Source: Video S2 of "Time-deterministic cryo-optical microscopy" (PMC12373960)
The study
The authors built an open-top chamber for an inverted microscope in which a cold liquid cryogen (isopentane and propane, about -185 °C) is poured onto living cultured cells during imaging. They test how such freezing affects cells and fluorescent probes, and image the frozen samples by slower optical methods.

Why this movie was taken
It pairs a fast recording through freezing with a 3D image of the same sample taken afterwards. The cells are neonatal rat cardiomyocytes loaded with the calcium indicator Fluo-4 (brighter when calcium rises), with no cryoprotectant. Left (orange): widefield fluorescence, 100 frames per second, scale bar 10 µm, with a printed clock starting at -5000 ms; a bar above reads "Live" (red) or "Cryofixed" (blue). This clip is played repeatedly, with a loop number shown. Intensity was normalized image by image for display, so brightness is not directly comparable over time. Right (grey): a rotating 3D rendering of Fluo-4 in the frozen cells, from 3D structured illumination microscopy (3D-SIM); its motion is only a change of viewpoint.

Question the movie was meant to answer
How does the Fluo-4 signal behave before and after cryogen is applied, and how is it distributed in three dimensions in the frozen cells?

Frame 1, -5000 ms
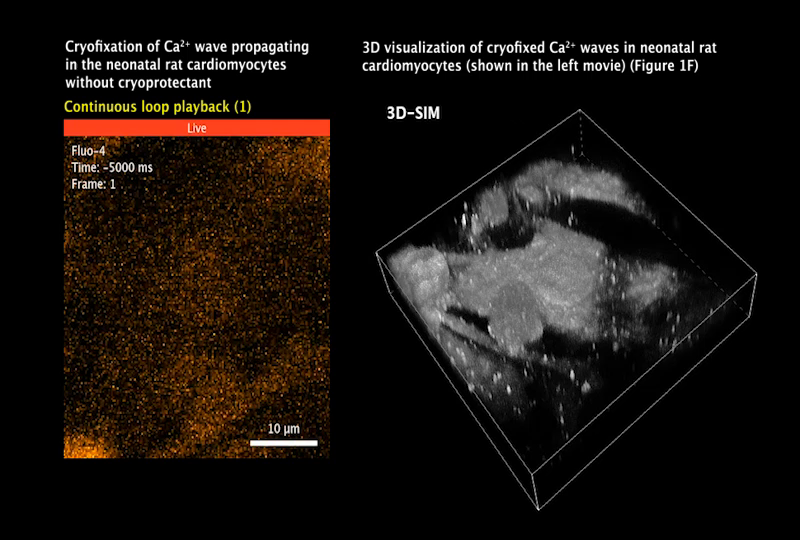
Neonatal rat cardiomyocytes run each beat on a calcium cycle. In cardiac muscle generally, depolarization lets calcium in through L-type channels, ryanodine receptors release much more from the sarcoplasmic reticulum, and myofilaments contract; SERCA and the sodium-calcium exchanger then clear the cytosol within a fraction of a second. Release can also spread from site to site by diffusion, as a calcium wave. Fluo-4 reports free calcium, and the cryogen will test whether freezing can halt this traffic of ions and dye quickly enough to preserve a momentary calcium pattern.

Five seconds before the clock's zero, the cells are live and probably between transients: Fluo-4 is barely above noise, with no wavefront, only faint cell-shaped patches and a stronger patch at one corner. That patch could be a cell with higher calcium, or simply thicker or more heavily loaded; per-image normalization prevents judging absolute calcium.

The 3D-SIM volume shows these cells later, already frozen. A broad, spread cell carries Fluo-4 through most of its body, separated from its neighbours by dark gaps. A smooth, rounded domain at its edge may be a nucleus or an overlapping cell, and the scattered bright puncta are possibly dye trapped in organelles or debris.

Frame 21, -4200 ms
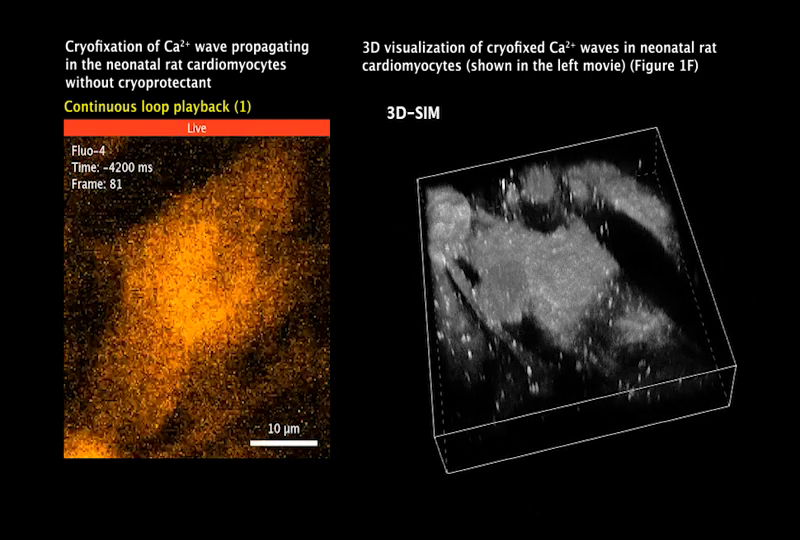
The myocytes are now carrying propagating calcium waves, not the near-simultaneous rise of an action-potential-driven beat. From about -4730 ms, Fluo-4 brightens beside the persistently bright corner, and by -4600 ms a separate focus, about 6 µm across, lights at the opposite upper end. The first front crosses the cell body at roughly 45-70 µm/s, while the second spreads toward it; by -4200 ms the two bright regions have joined across the middle.

That speed fits waves known from other cardiac preparations, in which calcium from one ryanodine-receptor cluster diffuses to the next and triggers release there. The upper focus begins as a small rounded patch and then enlarges, which favours its own release site over a wave arriving from outside the field.

Relative to the bright centre, the region crossed first has dimmed, consistent with calcium being cleared behind the front, probably by SERCA and sodium-calcium exchange. The earlier corner patch may therefore mark high calcium near the wave's origin, but it stays bright as its surroundings fade, so thickness or heavy dye loading remains possible.

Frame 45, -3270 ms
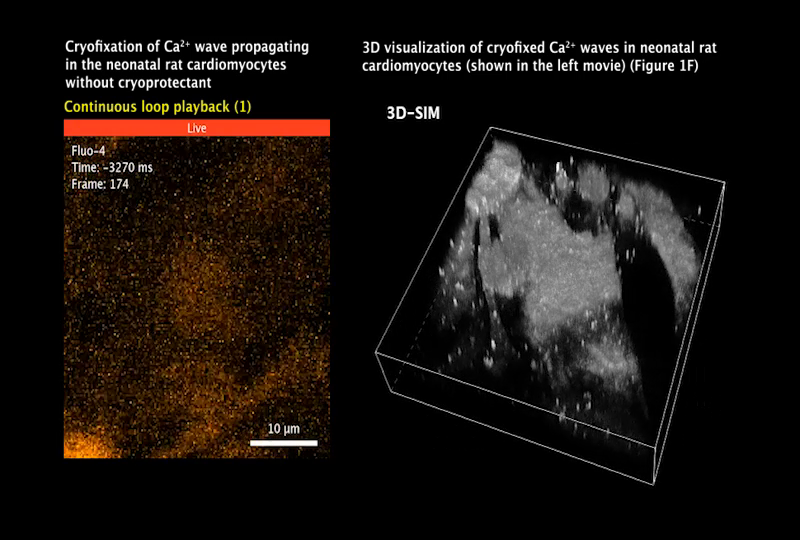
The myocyte is clearing its calcium in two stages. The cytosol falls to half its peak within about 250 ms, near the corner by -4100 ms and in the upper arm by -3800 ms, but a sharply bounded oval, roughly 10 by 14 µm, takes about 500 ms and is barely visible by -3270 ms. Its size, smooth edge and lag make it probably the nucleus, which was buried within the bright centre at -4200 ms. In rat ventricular myocytes, nuclear calcium also rises later and decays about half as fast as cytosolic calcium, mainly because it crosses the envelope by diffusion through nuclear pores (PMC6373492). Fluo-4 also often reads brighter in nuclei, and greater thickness would add signal.

Meanwhile a weaker rise starts beside the bright corner around -3770 ms. It spreads only some 15 µm from that corner by -3600 ms, reaches about half the brightness of the main wave there, and has faded by about -3330 ms without crossing the cell. It is probably an abortive release into cytosol whose stores are still refilling, or a small event in an overlapping cell. Its starting place strengthens the case for a release site near that corner.

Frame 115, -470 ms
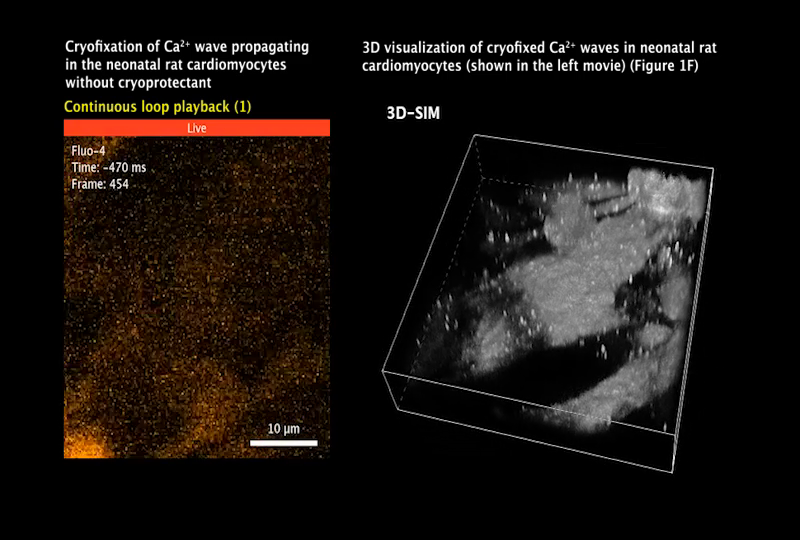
The myocyte fires a second full calcium wave, then clears it, so release is repetitive, roughly every 2 s. Fluo-4 is near baseline at -2800 ms. By -2340 ms a sharp front from the side of the bright corner has reached mid-cell while the upper end is still dark, and by -1870 ms the upper arm is bright and the region behind has faded. If this is one front, it covered at least 45 µm/s. The upper focus seen earlier is therefore not needed every cycle, whereas the corner side again leads. The gap probably reflects SERCA refilling the stores and ryanodine receptors recovering.

The same oval outlasts the cytosol, standing out at -1370 ms and nearly gone by -940 ms. This repeated lag supports a nucleus draining through its pores. Beside the corner, a weak rise between about -1530 and -1000 ms again spreads some 14 µm and dies, as in the first cycle.

The cell is not silent afterwards. From -600 ms a local release appears about 18 µm up the near side, widens from about 3 to 6 µm, and is fading by -470 ms. It is larger and longer than a single calcium spark, but has not yet become a wave.

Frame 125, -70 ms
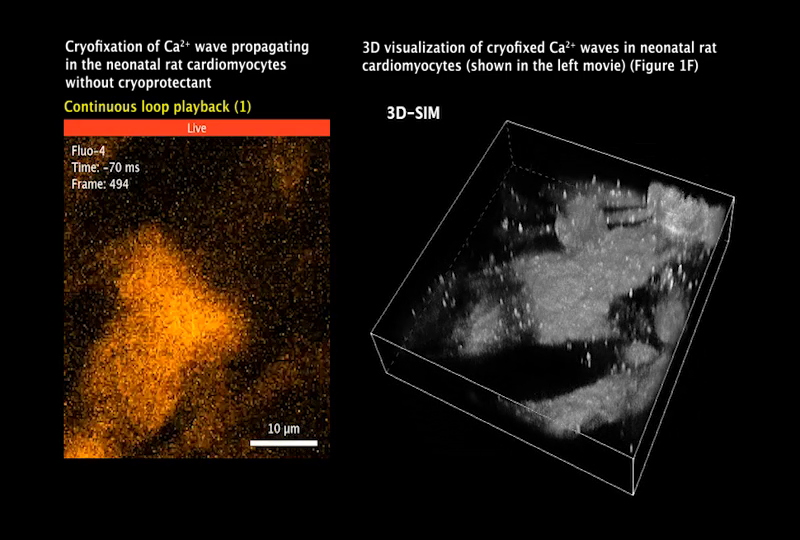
The myocyte is firing a third full calcium wave, again from the corner side, about 2.3 s after the second. The local release on the near side fades instead of spreading. Between -470 and -400 ms, calcium then lights more than 10 µm of the strip beside the corner, and by -370 ms it fills some 15 µm. That is far faster than the later spread, so part of the front probably entered from outside the field.

From -370 to -70 ms the front advances diagonally into the cell at a steady 50-67 µm/s. This steadiness favours regenerative release, each ryanodine-receptor cluster triggering the next, since diffusion alone would slow with distance. The cytosol ahead stays near rest. Fluo-4 is now brightest just behind the front and weaker toward the corner, consistent with clearance beginning there.

At the upper end, Fluo-4 in a small patch more than doubles over its resting level by -70 ms, within about 2 µm of where the first wave's upper focus began. A second release from the same site is the simplest reading, because the main front is still well short of it.

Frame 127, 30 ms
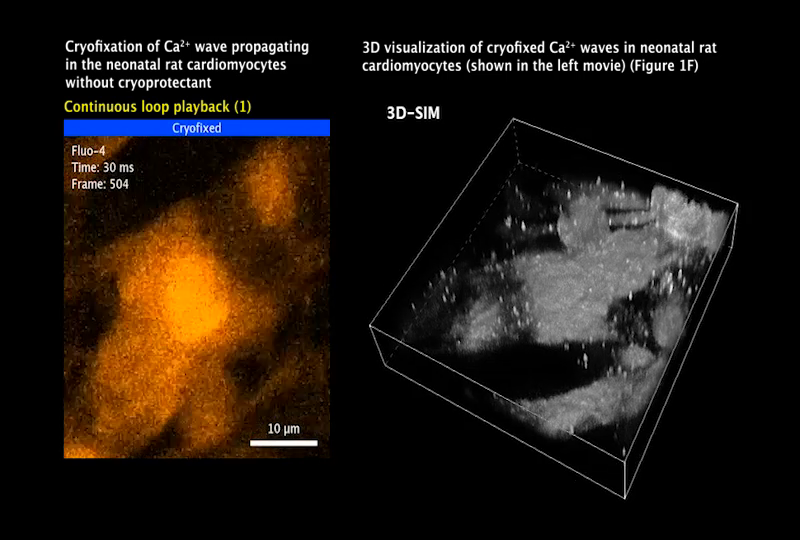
The cryogen arrests the third calcium wave partway across the myocyte. The front gains about 3.6 µm between -70 and 0 ms, but only about 0.7 µm from 0 to 30 ms, where its live speed would have added nearly 2 µm. Freezing has probably stopped calcium and dye from diffusing and halted channel and pump activity; part of the small remaining shift may be a change in brightness.

Fluo-4 also becomes roughly 40-50% less noisy at similar displayed brightness, which suggests several times more light, although display normalization hides the gain. The likely cause is that the dye fluoresces more efficiently when cold, even at low calcium. The lobe below the oval and the cytosol just ahead of the front brighten within 30 ms, too fast for a wave to reach them; other dim neighbours mainly become clearer as noise falls. Freezing-induced calcium leak is not excluded, so frozen brightness is not a direct calcium reading.

The oval identified earlier as a nucleus now stands out, but thickness and cold-enhanced dye may contribute. The faint upper patch has become a distinct oval by 0 ms, still separated from the front. It was already brightening in the live cell at the first wave's upper focus, so separate release explains it better than early cooling.

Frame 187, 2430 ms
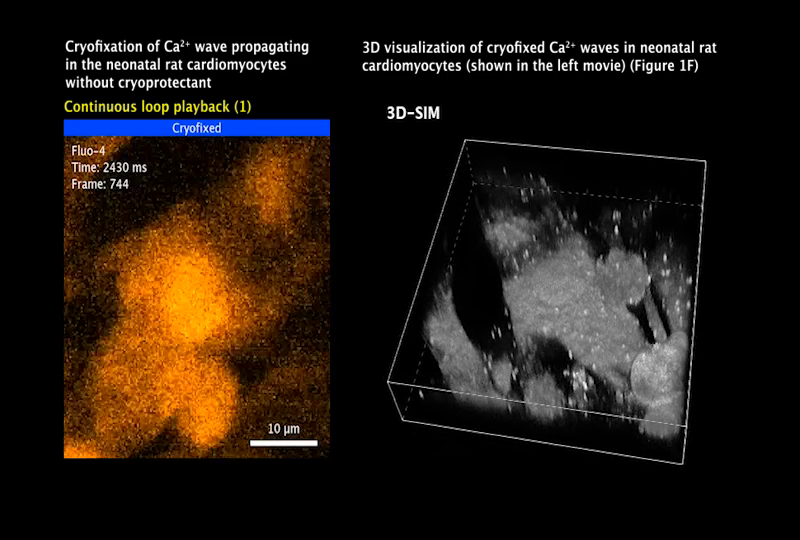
The myocytes hold one calcium pattern for about 2 s, because freezing has stopped the ion movement and pumping that would normally erase it. The live cell cleared most of its cytosol within about 1 s of each wave and fired again after roughly 2 s; here the bright oval and surrounding cytosol keep their places, with no new front.

The pattern had not fully settled at 30 ms, however. The rounded lobe below the oval keeps brightening relative to its surroundings, gaining most of its rise within about 150 ms and levelling off by 430 ms. Delayed cooling, a focal shift or late calcium leak could explain this. Fluo-4 also becomes grainier again, suggesting weaker signal, perhaps through photobleaching or light scattering by ice.

In the 3D-SIM volume, Fluo-4 fills the broad cell body. The rounded domain beside it has a scalloped edge and projects into the gap, so a nuclear reading of that domain looks doubtful; an adjoining cell or a bleb fits better. The widefield oval may still be a nucleus.

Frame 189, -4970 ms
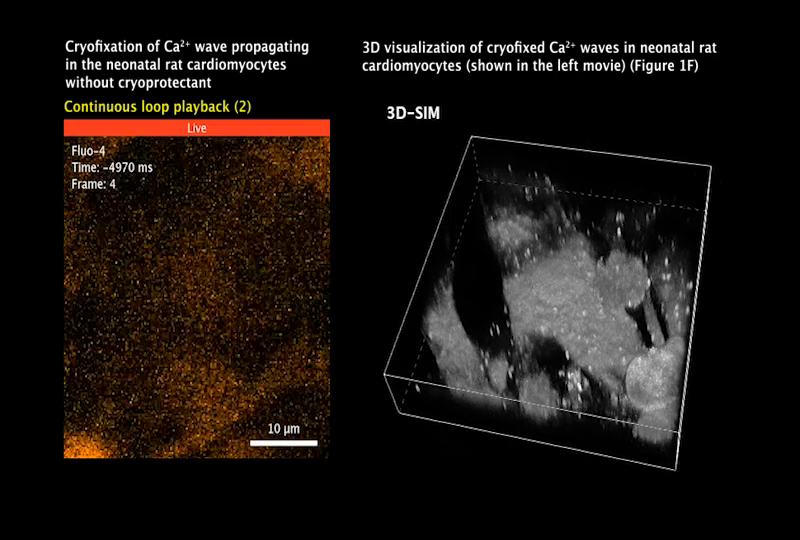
The myocytes have not thawed or recovered: the recording has restarted, showing the same live cells about 5 s before freezing, with calcium again near rest. Nothing new happens over these 30 ms, but the return allows the resting and frozen patterns to be compared.

At rest, Fluo-4 is strongest in the corner patch and next strongest at the lower lobe, with only a faint glow at the oval and a similarly faint band running from the lower cell toward its neighbour. After freezing, the oval far outshines that band and exceeds even the lobe and the corner. Uniform cold enhancement of the dye would have kept the resting ranking, so the frozen contrast probably preserves much of the third wave's calcium. The lobe's resting signal suggests that thickness or dye loading contributes there, but cannot by itself explain its late brightening after freezing; uneven cooling or late calcium leak still could.

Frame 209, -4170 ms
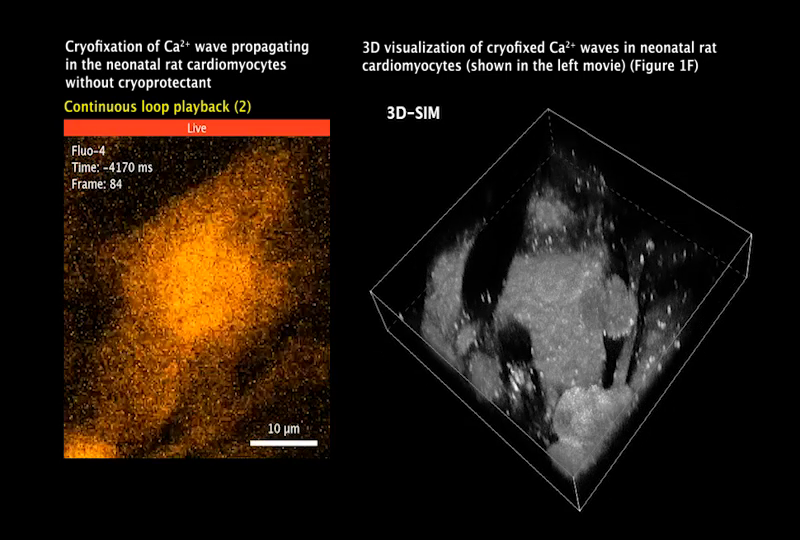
This is the same first wave replayed, so it is not evidence of recovery or another release, but it shows the sequence more finely. Release near the corner is already spreading by -4700 ms, and the upper site is lit by -4600 ms. The two bright regions are then nearly 30 µm apart, too far for a front moving at 45-70 µm/s to have linked them through this cell in that time. The upper rise is therefore independent; its small, rounded start within the field favours a local release site.

At -4300 ms the fronts face each other across a dim strip several µm wide, and a weak third rise lies beyond them. By -4170 ms calcium fills the strip, and Fluo-4 is strongest in the cell centre. In cardiac cells generally, colliding waves extinguish each other because the release sites behind each front are refractory. That would fit here, as no front visibly passes onward, though the interval after contact is short. The bright centre probably combines fresh release with the nucleus-like oval.

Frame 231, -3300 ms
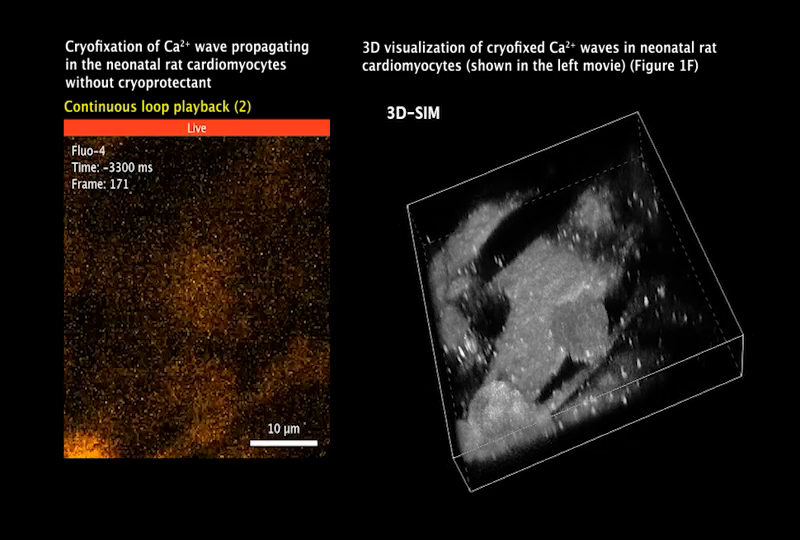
The replayed myocyte finishes its first wave by clearing calcium, and no front leaves the region where the two waves met. The upper arm next to the junction brightens further until about -4070 ms, so calcium still enters or is released there briefly, but the upper end beyond it only fades. Mutual extinction against refractory release sites therefore remains the best explanation, with some local spread across the junction. The arm nearer the corner, lit first, empties before the upper one, so clearance roughly follows the order of release. The oval again outlasts the surrounding cytosol, as expected if it is a nucleus draining into it.

The weak second rise starts beside the corner by -3770 ms, covers about 15 µm by -3570 ms, then shrinks back and is nearly gone by -3330 ms. It slows and dies without invading the cell around the oval, perhaps because release there is still refractory, or because the event lies in a separate, underlying cell.

The frozen volume has a bright, rounded mass at one corner; if it matches the persistent corner patch, thickness probably contributes to that signal.

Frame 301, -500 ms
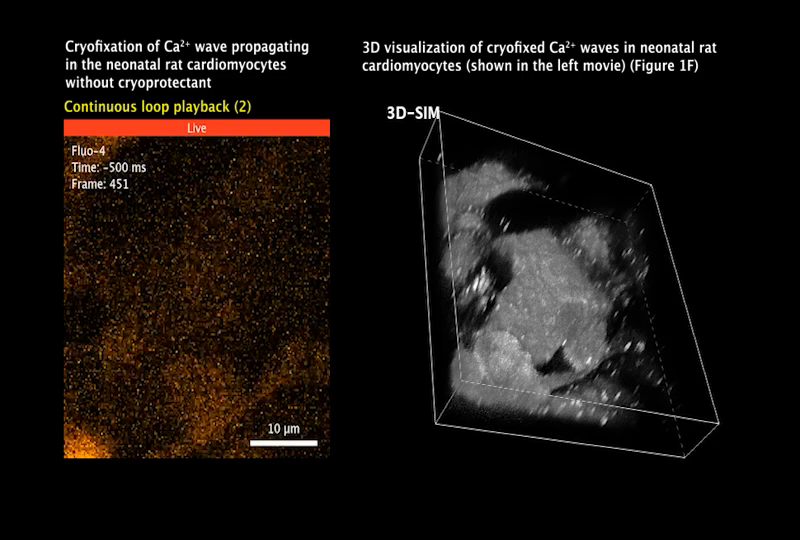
The replayed myocyte completes its second wave, and this view shows that the oval fills with calcium from the wave instead of launching it. At -2370 ms the front has only reached the oval, while its far half and the upper arm are still dark. By -1900 ms both are bright and the cell behind has faded. Unlike the first wave, the upper focus does not fire ahead of the front, so release continues into the upper arm without a collision; only a strip at the field's edge beyond that arm brightens early, from about -2230 ms, probably in another cell. The oval stands alone in the cell at -1400 ms and is nearly gone by -970 ms, again as expected of a nucleus draining slowly.

Fluo-4 also rises weakly beside the corner from about -1530 ms, a little over 1 s after the main wave began there. It spreads some 14 µm and dies by -1000 ms, much as in the first cycle, so an abortive release recurs at this site or in an overlapping cell.

From -600 ms a compact release appears about 18 µm up the near side. It grows to about 6 µm across by -530 ms and is already dimming at -500 ms, so this local event has not triggered a wave so far.

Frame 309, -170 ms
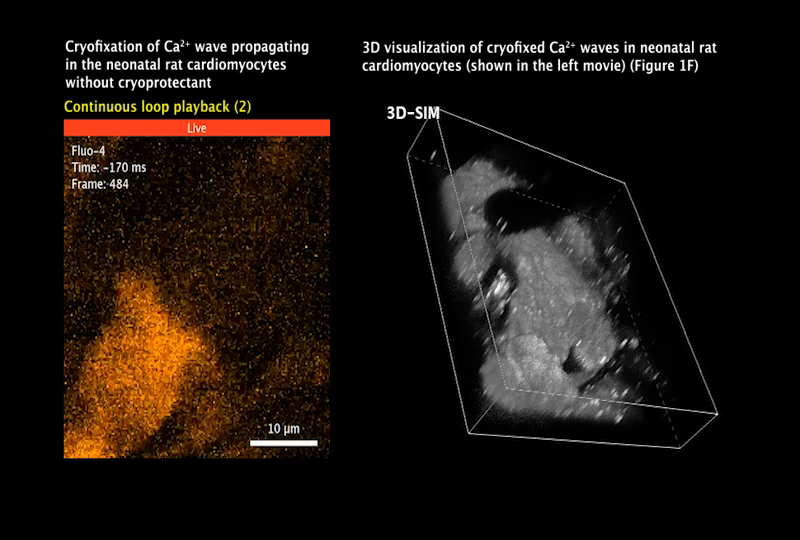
The replayed myocyte carries its third wave by regenerative release, with the active front now crossing from one side of the cell toward its centre. From -370 to -170 ms the front gains about 11 µm, or 55 µm/s, somewhat more along its leading edges. A dark, cell-free-looking gap bounds the wave on its lower side, and the lobe beyond it stays near rest, so calcium is probably confined by the cell border. By -170 ms Fluo-4 is strongest at the inward shoulder and paler behind, suggesting that clearance has begun there.

The compact release seen at -500 ms fades by about -470 ms, leaving a faint streak toward the near edge. By -400 ms the strip is continuous and brightest nearer the corner, so the local event probably did not launch this wave by itself; entry from the corner or from outside the field fits better. It does show that release sites on this side had recovered before the wave arrived.

The upper end stays at rest through -170 ms.

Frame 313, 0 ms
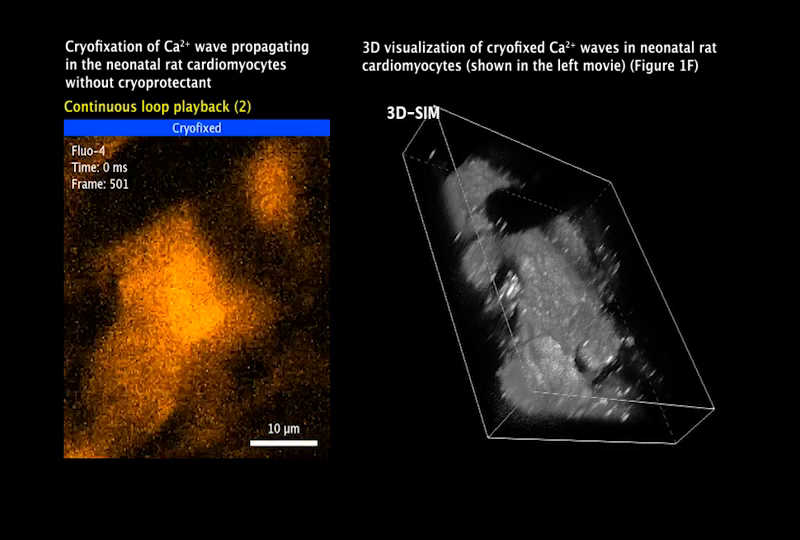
The replayed third wave keeps regenerating until freezing catches it. From -170 to -70 ms the diagonal front advances at about 65-70 µm/s; from -70 to 0 ms it gains another 3-5 µm, depending on where it is measured, or roughly 45-75 µm/s. The cell thus shows no strong slowing before cryofixation, which argues against prolonged cooling that would have crippled calcium release beforehand.

The nucleus-like oval brightens as the front sweeps across it: the front is near its middle at -70 ms and reaches its far edge by 0 ms, so the oval's contrast is partly live calcium. By 0 ms it outshines the paler cytosol behind, which fits clearance there plus slower nuclear handling, though cold-enhanced Fluo-4 may add to it.

The upper site begins to brighten between -100 and -70 ms and is a distinct oval by 0 ms, still separated from the front by several micrometres of dark space, so this wave has not reached it. It lies within a few micrometres of the first wave's upper focus and grows at a similar pace, so a second release from that site is likelier than early cooling.

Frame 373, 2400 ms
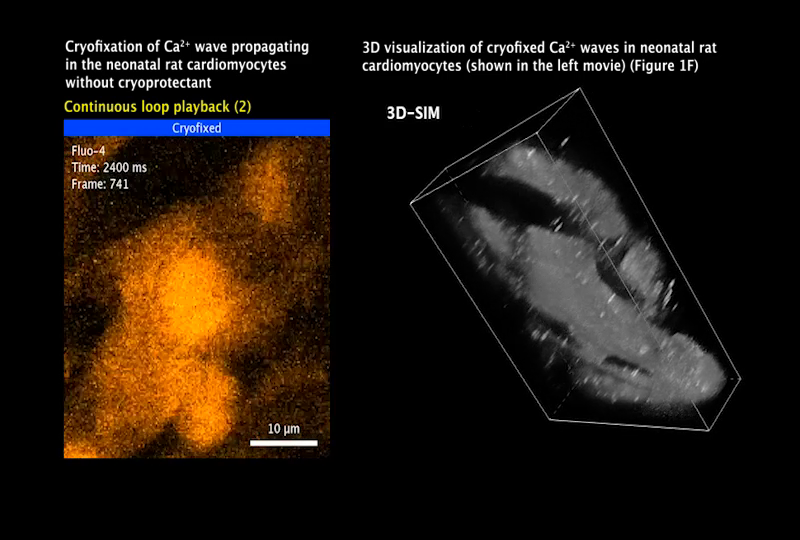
Freezing keeps the myocytes' calcium pattern stable for at least 2 s: from 400 to 2400 ms no front advances and the oval does not drain, although the live cell largely emptied its cytosol within about a second. This fits arrested diffusion, channels and pumps. The stable pattern is not an exact copy of 0 ms, however. By 400 ms the lobe below the oval has brightened about threefold on the display while the main body hardly changed, so late cooling, a focal shift or calcium leak altered the contrast there first. The lobe partly fills the space I called cell-free, leaving only a narrow notch.

The frozen volume, turned edge-on and then to its opposite face, shows a broad, flat cell with thicker masses at its margin. Its face-on views match the widefield pattern: the corner mass, the notch, a rounded domain where the lobe lies, and a separate bright patch where the upper oval lies. The broad bright body ends near the arrested front, and the cytosol beyond, which earlier waves filled, is much dimmer. The volume therefore probably contains the frozen wavefront, although it also falls where thickness could change.

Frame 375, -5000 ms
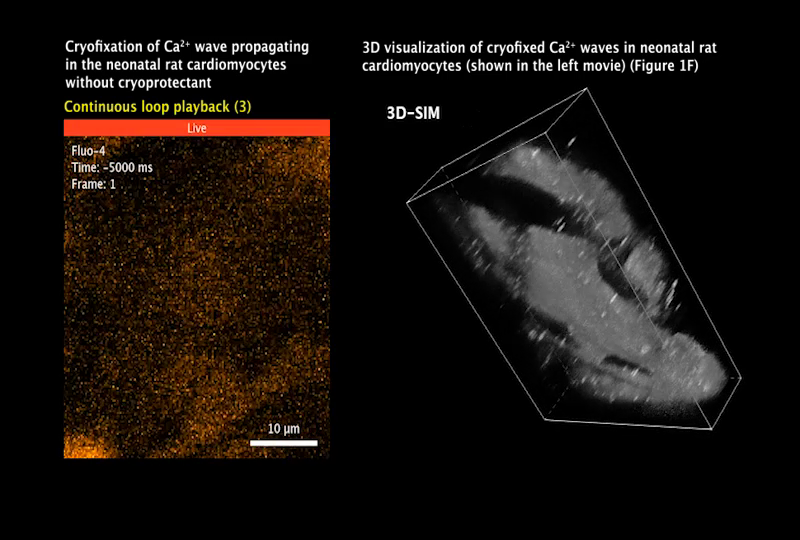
The frozen myocytes hold their calcium pattern through 2430 ms; the apparent clearing after that is only the recording restarting with the same live cells 5 s before freezing, not thawing or recovery. No wavefront crosses the cell in this resting frame, so calcium is probably low between releases.

The comparison refines my earlier reading of the oval and lobe. At rest, Fluo-4 is clearly stronger in the lobe than at the oval, and about equal in the oval and the band toward the neighbour, but in the frozen cell the oval is brightest. Uniform cold enhancement of the dye would not reverse that order, so the oval probably retains calcium from the third wave. The lobe's resting glow suggests thickness or dye loading contributes there, but it is dim until freezing and then brightens late, so leak, uneven cooling or a focal shift is still needed.

The upper corner's resting glow is diffuse, unlike the compact frozen oval nearby, so dye distribution alone does not explain that oval. It lies where the first wave's upper focus arose, which favours a separate release caught by freezing.

